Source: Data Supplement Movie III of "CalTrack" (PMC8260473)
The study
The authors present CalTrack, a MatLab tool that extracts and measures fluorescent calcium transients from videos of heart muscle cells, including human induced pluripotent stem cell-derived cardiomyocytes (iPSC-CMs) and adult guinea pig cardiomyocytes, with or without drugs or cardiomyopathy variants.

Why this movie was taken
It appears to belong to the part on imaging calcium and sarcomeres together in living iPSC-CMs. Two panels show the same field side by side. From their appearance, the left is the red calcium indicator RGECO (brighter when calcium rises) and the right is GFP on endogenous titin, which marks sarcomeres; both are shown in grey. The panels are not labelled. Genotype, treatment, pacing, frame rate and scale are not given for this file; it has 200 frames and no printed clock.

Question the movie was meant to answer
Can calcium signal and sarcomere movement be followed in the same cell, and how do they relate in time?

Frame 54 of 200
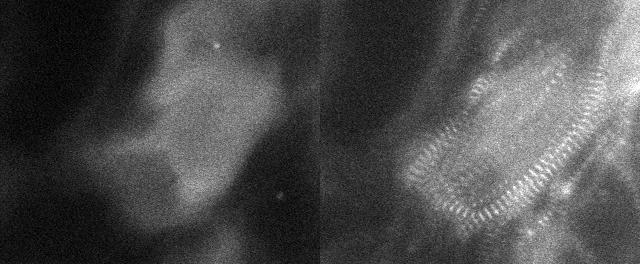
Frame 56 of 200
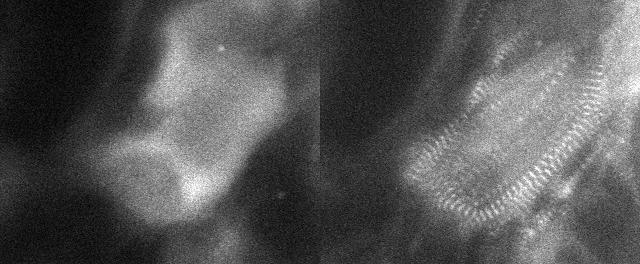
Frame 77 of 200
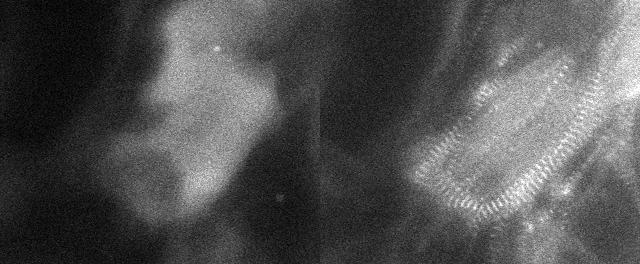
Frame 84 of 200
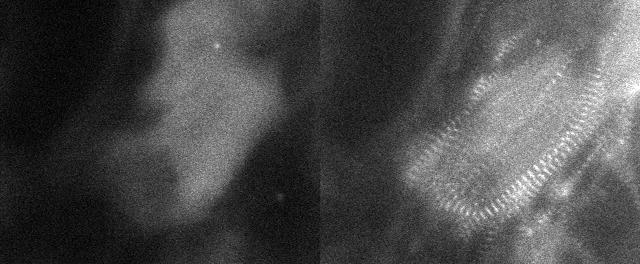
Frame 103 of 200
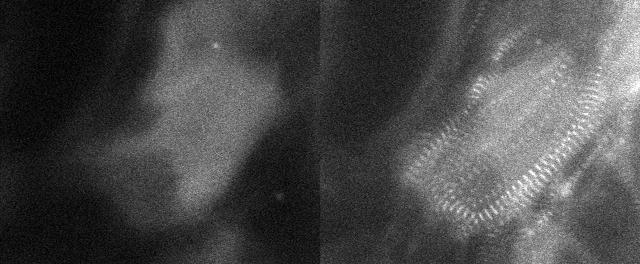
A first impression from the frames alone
Local calcium rises cluster in late diastole of every cycle, at changing sites. Seen in the notes' frame readings: weak local RGECO rises occur at about 45-49, 94-101, 147-152 and 191-200, in every rest period. Counted from the preceding upstrokes (3, 53, 103, 153), they all start about 38-44 frames into a cycle of about 50 frames, and little is seen earlier in diastole. The sites differ, but the phase repeats. Inference: release sites may stay refractory until the sarcoplasmic reticulum refills, so leak reappears in one window. Known in sinoatrial node cells: late-diastolic local releases can help drive the next beat through the sodium-calcium exchanger. An immature iPSC-CM could do something similar, although the near-constant 50-frame period favours external pacing, in which case these would be subthreshold leak. The weak amplitude and falling baseline may bias detection toward late diastole.

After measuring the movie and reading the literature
Small calcium rises between beats, mostly late
In the four rest periods filmed, one electrically paced human stem-cell-derived heart muscle cell shows small local rises in calcium that often return to the same spots and are more frequent late in the rest period, though not confined to it.

Three things speak against the finding as written. First, its sharp late window is mostly made by detection. Counting only places where fluorescence rises gives 15 of 15 events at frames 43-49 of the 50-frame cycle, but the same test finds only 0-3% of modest artificial events while the transient is falling. Second, when each cycle is compared with the other three, giving even sensitivity of 0.91-0.94, 7 of 25 onsets are early. One, at frame 184, is a true rise about 0.6 s after the upstroke. In the other six, fluorescence is still falling; movement explains at most two of the seven. Third, the sign-reversed control is also mostly late, 16 of 22 falls. Falls are expected when events sit in the comparison cycles or end, but this weakens the timing claim.

What remains is solid for the events themselves. Local rises of roughly 8-20 grey levels appear in 4 of 4 rest periods, well above a shot noise of about 0.55. All 18 late events are absolute rises in fluorescence, and in 17 of 18 the titin-GFP panel is quiet. These are calcium signals rather than movement. A second cell at the bottom edge also shows one large rise before a beat.

A late preference is likely but modest: 18 of 25 onsets, with more late than early in 4 of 4 cycles. Four of the 18 lie within three frames of the end of the cycle, near the upstroke. 'Changing sites' is misleading: 10 of 18 late events lie within 12 pixels of an event in another cycle, against 2.7 expected at equally bright positions, while 4 are isolated.

The best explanation is spontaneous local calcium release at preferred sites. Release from the sarcoplasmic reticulum, and its recovery by refilling or loss of refractoriness, are inference: no drug, pause or rate change was tested. The supplement states 1 Hz pacing, and beats are constant to about 0.1 frame, so a pacemaker role cannot be tested. The claim covers one cell and four cycles; neither other movie can test it.

The paper plots only average calcium, sarcomere length and their loop for this experiment; Figures 1, 2 and the graphical summary show whole-cell data. Same-site sparks in hiPSC-CMs are known, late-diastolic releases are known in sinoatrial cells, and post-beat refractoriness in trabeculae. Only the phase within a paced cycle, seen alongside sarcomeres, is left as new. Longer recordings with pauses, altered rate and ryanodine-receptor block would decide.

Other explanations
1) Late timing is only detection or template bias: explains all of the 15-of-15 window; the late falls (16 of 22) favour it, flat injected sensitivity and 4 of 4 cycles speak against; about 40% for the timing, not for the events themselves. RGECO nonlinearity (the same release giving a smaller signal on a raised baseline) was not modelled and is included here. 2) Movement or focus: 17 of 18 late events have quiet GFP; below 5% for them, open for some early ones. 3) Pacemaker-like drive of the next beat: beats are paced at 1 Hz with constant intervals; untestable, about 5%. 4) First part of the paced upstroke: possible for the 4 of 18 onsets at phase 48-50; 14 of 18 start earlier. 5) InsP3-receptor/nuclear-envelope release near the rounded dark area: untested, about 15%. 6) Diastolic L-type-channel-triggered sparks (nifedipine cut sparks by 61% in hiPSC-CMs): untested here.

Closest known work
Nearest opened: PMC3567046, spontaneous sparks in hiPSC-CMs with repetitive occurrence at the same sites, which covers the events and site re-use. Left as new: only their phase within a 1 Hz paced cycle with simultaneous titin-GFP, in one cell. PMC5612473 (opened): late-diastolic local releases in sinoatrial cells, release period 321 ms in a 392 ms cycle; same phase, but spontaneously beating pacemaker cells. PMC6062622 (opened): refractory interval after the stimulated twitch, then aligned spontaneous contractions and waves in rat trabeculae with caffeine and isoproterenol; same recovery idea, different scale. PMC13466060 (opened): says local Ca releases in hiPSC-CMs were already reported; that primary paper was not found or read and could cover the timing too. PMC3883750 (opened): late-diastolic rise in ES-derived cells, spatially homogeneous. PMC2671137 (opened): sparks in hESC-CMs. PMC5796647 seen only as a search result. PMC3690898 not available.

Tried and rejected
Diastolic-median maps favour late phases because the decay stays in. A high-pass rise detector was flooded by movement and decay before phase 36. One injection script returned nothing and was rewritten. My earlier statement that most early detections overlap movement is withdrawn: only 2 of 7 have a raised GFP residual. The random-position null for sites was replaced by a brightness-matched one; recurrence survived but weakened (median 10 px against 24). Saturated s001 gave nothing interpretable.

